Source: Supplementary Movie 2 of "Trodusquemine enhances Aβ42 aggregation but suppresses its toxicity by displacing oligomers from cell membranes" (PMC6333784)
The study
The authors test how trodusquemine, an aminosterol first isolated from dogfish shark liver, affects aggregation of the amyloid peptide Aβ42 and its toxicity, in the test tube, in neuroblastoma cells and in a C. elegans model of Alzheimer's disease (AD).

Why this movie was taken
It is an example recording from the automated movement assay. The worms are strain GMC101, which expresses human Aβ42 in body wall muscle (it also carries an intestinal GFP marker, not used in this assay). They were kept at 24 °C on plates with FUdR, which inhibits the growth of offspring, and given 20 µM trodusquemine from the L4 larval stage; they were filmed at day 5 of adulthood. Companion movies show untreated AD worms and wild-type worms with and without the compound. Worms were washed off in M9 buffer and spread in liquid over a 9 cm plate without bacteria. Single wide-field greyscale view of many worms, no fluorescence channel. The methods state recording at 20 frames per second for 60 s; this file has 200 frames, and its frame interval is not stated. No clock or scale bar.

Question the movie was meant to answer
How do AD worms given trodusquemine move in liquid at day 5 of adulthood: how often do they bend, how fast do they swim, and are any not moving?

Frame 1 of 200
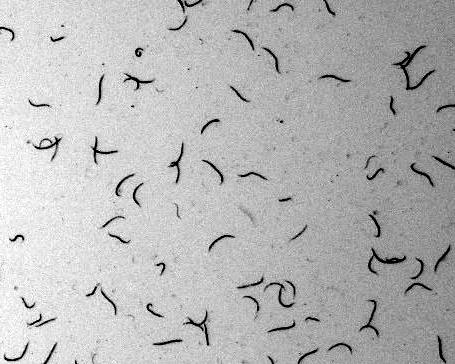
Each dark, curved body is an adult C. elegans whose swimming reads out how well its body wall muscle works. Ninety-five muscle cells run in four strips beneath the cuticle; cholinergic motor neurons contract one side while GABAergic neurons relax the other. Alternating this pattern between dorsal and ventral sides throws the body into C-shaped bends, which healthy young adults are known to repeat roughly one to two times per second in liquid. In GMC101 these same muscle cells make human Aβ42, and in earlier work its aggregation at raised temperature led to paralysis. Bend rate, swimming speed and the fraction not moving therefore test whether muscle function holds up when trodusquemine is present.

Here several dozen worms are spread through the buffer, some crossing or touching one another. Many are held in smooth C-shaped arcs, as expected mid-stroke; others are nearly straight, S-shaped or sharply hooked, and one is tightly coiled. This mix would fit animals caught at different phases of an unsynchronised swim, but a paralysed worm can also rest bent or straight, so one frame cannot separate the two. A few pale, thin outlines may be shed cuticles, carcasses or out-of-focus worms. Only posture changes in later frames will show which muscles are working.

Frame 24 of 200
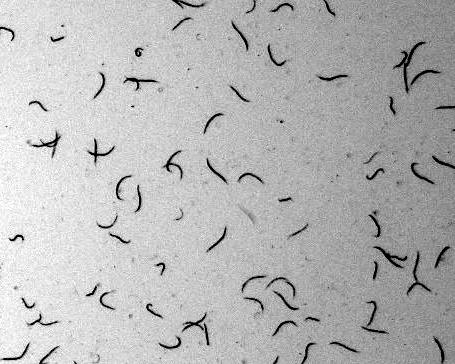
Many of these worms have working body wall muscle on both sides, because their bends reverse. Near the centre-left, one C-shaped animal straightens, curves the opposite way and is back near its starting bend by frame 24; its neighbours complete similar cycles in roughly 16 to 23 frames. If the stated 20 frames per second applies, that is about one cycle per second, but this file's timing is unconfirmed. The swimmers beat out of phase and mostly shift little, so bend rate and travel speed are separate readouts.

Other worms hold one shape throughout: the tight coil, a small hook, an S-shape and several nearly straight bodies. Their muscle is probably paralysed, possibly from Aβ42 toxicity, though death or a pause is equally possible over so short an interval. So function is uneven among treated animals, and this movie alone cannot show what the compound changed.

One correction: at least one pale, thin outline flexes repeatedly, so it is a live, slender worm, not a carcass or cuticle.

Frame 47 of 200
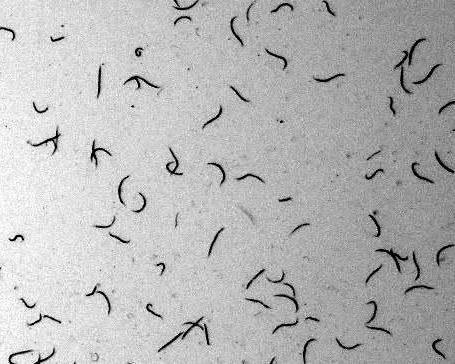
The swimmers keep a steady rhythm, completing roughly one more full bend cycle, so the alternation between dorsal and ventral muscle is sustained. In the centre-left pair, one worm passes from its C shape through nearly straight to the opposite bend and back, while its neighbour repeats its bend after about 19 frames, close to the earlier estimate. That neighbour is S-shaped around frame 32: one end has already reversed while the other has not. This fits a bending wave travelling along the body, which other work attributes partly to stretch feedback in the motor circuit.

Some animals are slow rather than weak: one arched worm near the centre deepens its bend until about 31–33, as far as its neighbours bend, then takes until 47 to flatten most of it, without reversing. Its muscle can shorten fully on that side, so slow relaxation or late opposing drive is likelier than weakness.

The coil, small hook and S-shaped worm remain fixed. A wavy worm directly beside active swimmers is equally still, so local conditions in the liquid probably do not explain its immobility. Aβ42 toxicity, a long pause or death remain possible.

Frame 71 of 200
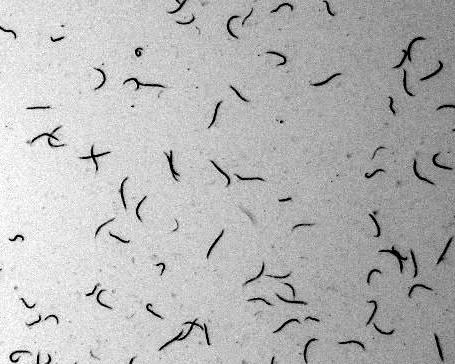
Working muscle runs at very different paces from worm to worm, and stillness proves reversible in at least one animal. Near the upper left, a worm that had bent clearly around frames 24 and 42 goes almost straight from about 47 to 66, then curls into a clear C by 71. Its muscle can contract, so this stillness was a pause or very slow activity, possibly from intermittent motor drive. Some worms I called probably paralysed may likewise be resting.

The centre-left neighbour repeats its bend in about 18 frames and its partner in 21–24, whereas a U-shaped worm near the left edge takes about 15 frames just to straighten and then lingers near straight. Slow relaxation or weak opposing contraction could explain that, through muscle damage, altered motor drive or age.

The slow arched worm near the centre now reverses into a shallower opposite bend by about 57, so both sides work, but slowly. The coil, small hook and S-shaped worm still show no bending.

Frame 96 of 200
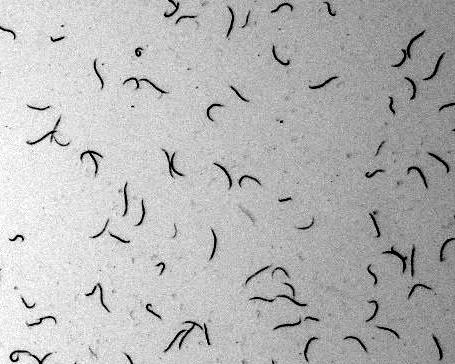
Fixed posture and lost muscle function are again shown to be different things, because three animals leave strongly bent shapes. Near the lower left, a worm holds a C from about frame 71 to 92 and is opening by 96. At the lower right, an arched worm closes into a ring by about frame 79, stays curled through 88, then opens into an S. Near the right edge, a worm that had kept one curve since the start straightens by about 77 and then bends the opposite way. Prolonged contraction along one side, with delayed relaxation or weak opposing drive, would probably produce such holds; in other studies, curling while swimming becomes commoner with age (PMC4102393).

The upper-left worm that had been straight now beats both ways in roughly 19–20 frames, and the centre-left pair keeps a similar rhythm. The slow worm at the left edge goes from straight to an opposite arch and back to a shallow U, so both sides work, slowly.

The tight coil and S-shaped worm remain unchanged, making paralysis or death likelier without proving either. The small hook starts to fold slightly tighter, so its muscle may still be shortening.

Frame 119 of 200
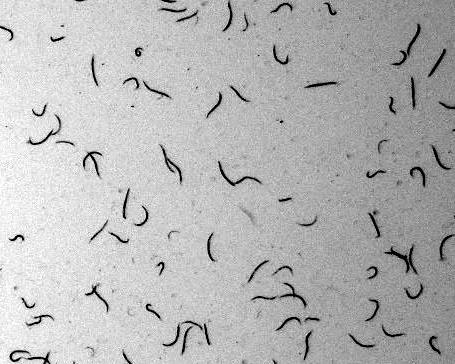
Muscle output now spans at least a fourfold range, from rapid cycling to none. The fastest swimmers in the left half repeat a full bend in about 13–16 frames. One passes from S to U, straightens, arches the opposite way and is back to its S by frame 111, while the arched worm touching it never changes. The slow worm at the left edge deepens its U until about 112 and has barely begun to release it by 119; its previous deepest U was near 49, so its cycle lasts about 63 frames. Slower motor rhythm or stiff, damaged muscle could explain this.

Activity also fades within one animal. One of two worms side by side at centre-left bends clearly until about frame 104, then stays almost straight, while its partner keeps a cycle of about 19 frames. A pause is likelier than sudden muscle failure.

The lower-right curler recoils by 104, opens by 111 and curls apparently the other way by 119. This favours exaggerated alternating bends over the one-sided contraction I suggested.

About twenty bodies, including the coil and S-shape, do not swim. The small hook folds its two limbs closer together over this interval, a slow one-way change rather than a stroke.

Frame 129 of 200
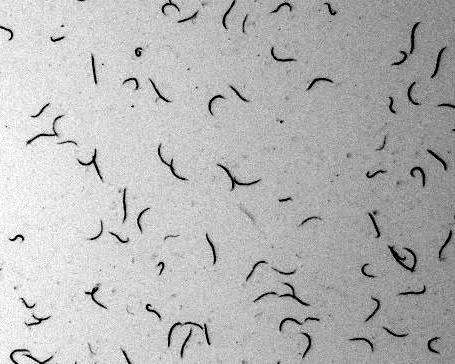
Slow release, not inability to contract, marks the slow worm at the left edge. Its U opens from one end first: it is S-shaped at 123–126, with the other end still hooked, and only nearly straight by 129. Opening to this point has taken some 15 frames since its deepest bend, whereas forming the same U took about ten (99–108). Slow relaxation of the shortened side or late, weak opposing drive would both produce this; the movie cannot separate them.

The centre-left worm that had gone straight bends again by 122–124 and restraightens, supporting a pause, while its partner fully reverses its C, half a cycle in ten frames. The lower-right curler also uncurls and curls the other way, so both sides remain driven.

The thin, pale worm below that pair is among the fastest, passing from arch to cup and nearly back in about ten frames; its slenderness may mean a younger or less developed animal. The coil and S-shaped worm stay fixed, and the small hook keeps its tightened fold.

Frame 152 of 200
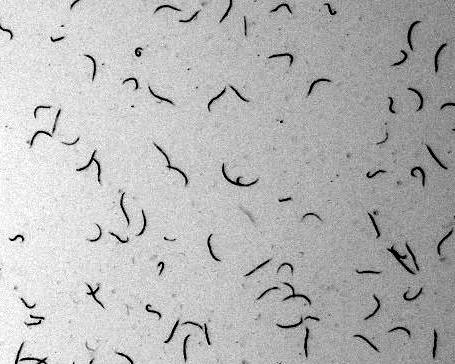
Pausing and intact muscle function prove compatible: the centre-left worm that had been nearly straight regains full strokes, bending one way by frame 133, deeply the other way by 144–148, then straightening. Its muscle can still produce force on both sides, so its earlier lapse was probably a temporary drop in motor drive. Its partner keeps cycling in roughly 18–19 frames.

The slow worm at the left edge stays almost straight until about 140, then bends into an arch by 144–152. From its deepest U near 112 to its deepest arch near 148 is about 36 frames, so its half-cycle is still roughly twice as long as its neighbours' full cycle. Its wait of some ten frames near straight fits late switching of drive, although slow relaxation or weak contraction could contribute.

The thin, pale worm repeats its cup about every 13 frames, the shortest cycle here, as does another slender worm at the right.

About twenty bodies, including the coil, hook and S-shape, do not swim; unlike the resting worm, they have shown no stroke.

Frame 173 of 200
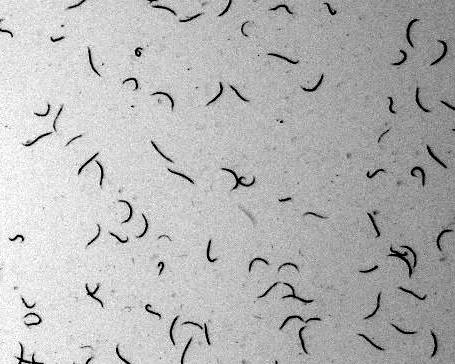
The slow worms are still alternating both muscle sides, only slowly. At the left edge, one relaxes from its arch to nearly straight by about frame 159, lingers there until 166, then forms a U by 173. Its deepest U before that was near 112, so its cycle is a little over 60 frames, while nearby worms complete cycles in about 16–20. Above centre, a worm is slower still: it keeps a hooked arch through 165, then is nearly straight by 173. It last held this arch around 66, so its cycle is nearer 90 frames.

The centre-left worm that had paused now deepens and eases its bend without clearly reversing, while its partner reverses and returns. This probably reflects a temporary bias toward one muscle side, since it bent both ways earlier.

About twenty bodies, including the coil, hook and S-shape, show no strokes. One curved worm keeps its shape while a swimmer touching it bends, so contact does not visibly rouse it; paralysis or death fits, but neither is proven.

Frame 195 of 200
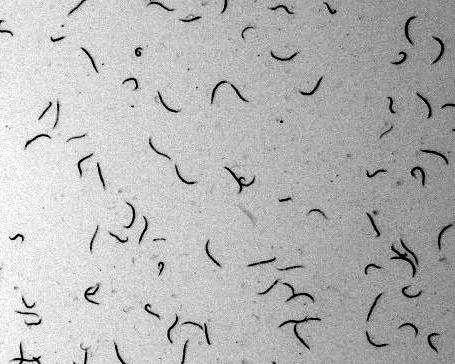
Most of these worms still drive both sides of their body wall muscle as the recording nears its end, with no general slowing. The upper worm of the centre-left pair reverses its C by frame 184 and regains it by 195, about 25 frames per cycle; its partner takes 17–20.

Slow alternation is not confined to one animal. The left-edge worm opens its U gradually, from about 177 to nearly straight by 191, again more slowly than it formed it; deepest bends near 112 and 175 put its cycle at about 63 frames. The worm above centre, nearly straight at 173, forms a U by 183 and keeps it through 191, about 80 frames after its last bend that way. Both can contract on either side, so slow muscle relaxation or delayed alternation of motor drive is likelier than paralysis.

About twenty of roughly 80 bodies, including the coil, hook and S-shape, still show no strokes. Paralysis or death is probable, but without the companion movies the compound's effect cannot be judged.

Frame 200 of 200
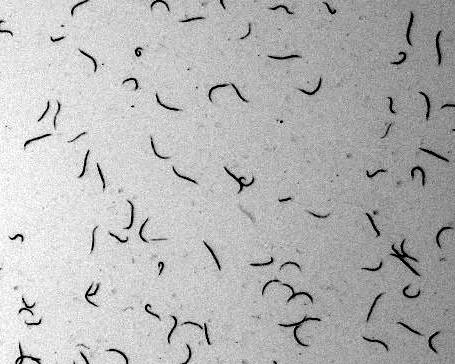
The treated worms end the recording with muscle on both sides still alternating. Just right of centre, an arched worm passes through nearly straight into a shallow cup, most of a half-cycle in five frames; in the left-hand cluster, a slender worm dips into a cup by 198 and is leaving it by 200. The centre-left pair moves out of phase: the upper worm keeps its C while the lower one goes from an S into the opposite C, so each animal follows its own motor rhythm. The worm above centre that held its U through 191 is nearly straight by 199, again opening slowly.

The coil and the S-shaped worm never bent in any interval examined, and the small hook only folded gradually tighter. If filming was at 20 frames per second, that is only about ten seconds, so paralysis or death is probable but a long pause remains possible. Most treated worms therefore can swim, many near one cycle per second on that timing but with little travel, alongside a slow group and an immobile minority.

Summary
Swimming in these GMC101 worms depends on motor neurons switching contraction between dorsal and ventral body wall muscle, the tissue that makes Aβ42. From frame 1 to 200, most of the roughly 80 treated adults kept this switching going. By frame 24 neighbours at centre-left had reversed their C-shaped bends, and similar swimmers still cycled every 17–25 frames near frame 195, with no general slowing. Drive was intermittent in some: an upper-left worm bent around 24 and 42, went straight from about 47 to 66 and then swam, and a centre-left worm paused from about 105 to 118 and regained full strokes by 123–133. Slow worms kept alternating: one at the left edge needed about 63 frames per cycle and one above centre 80–90. About twenty bodies showed no strokes, including the coil and S-shape; the small hook among them folded gradually tighter, mostly between 85 and 130. Muscle performance was therefore uneven across the population.

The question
Most treated AD worms still bend both ways. Among swimmers that could be followed, the usual cycle is 17–26 frames (median about 19, fastest 13), with a few at about 60–90. If filming was at 20 frames per second, that is about 1 cycle per second for the typical swimmer and 0.2–0.3 for the slowest, but the timing is unconfirmed. Swimmers travel little: the median net shift is about one body length over the whole file, roughly 0.1 body lengths per second on that timing. About twenty of some 80 bodies show no swimming throughout; paralysis, death and long pauses cannot be separated. In the companion movies, 26 of about 55 bodies stay in place without trodusquemine, against at most three of about 50 in each wild-type recording. Repeated bend cycles were measured in 38 of 60 tracked treated AD worms, 19 of 50 untreated, and 39 of 41 and 42 of 48 wild type. This fits partial preservation of movement by the compound, but it is one recording per condition. Cycle time among active swimmers is similar in all four (medians about 20–25 frames), so the difference lies mainly in how many worms swim.

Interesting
First, the slow left-edge worm forms its U in about ten frames but takes 15–20 to open it, three times over (from about 49, 112 and 175), then usually lingers near straight. This could mean slow relaxation of Aβ42-loaded muscle, late opposing drive, or both. Confidence in the asymmetry is good, in its cause low; calcium imaging of motor neurons and muscle together would separate them.

Second, the non-swimming bodies are shorter than the swimmers, with a median about two thirds of their length, including the S-shape, the small hook and a short straight body near the centre. The untreated AD movie shows nearly the same difference, so it need not come from the compound. They could be stunted, shrunken after early paralysis, or offspring that escaped FUdR; tracking individual size, feeding and paralysis from L4 would separate these.

Third, non-swimming may hide slow activity. The small hook tightens, and a worm near the right edge keeps one curve until about 50, straightens by 77, bends fully the other way by about 120 and then holds that hook to the end. It therefore can use both muscle sides but takes about 70 frames for one reversal, and a short count would score it as not moving. Longer filming, a touch or light stimulus and a viability stain would help, followed by amyloid staining of the same animals.

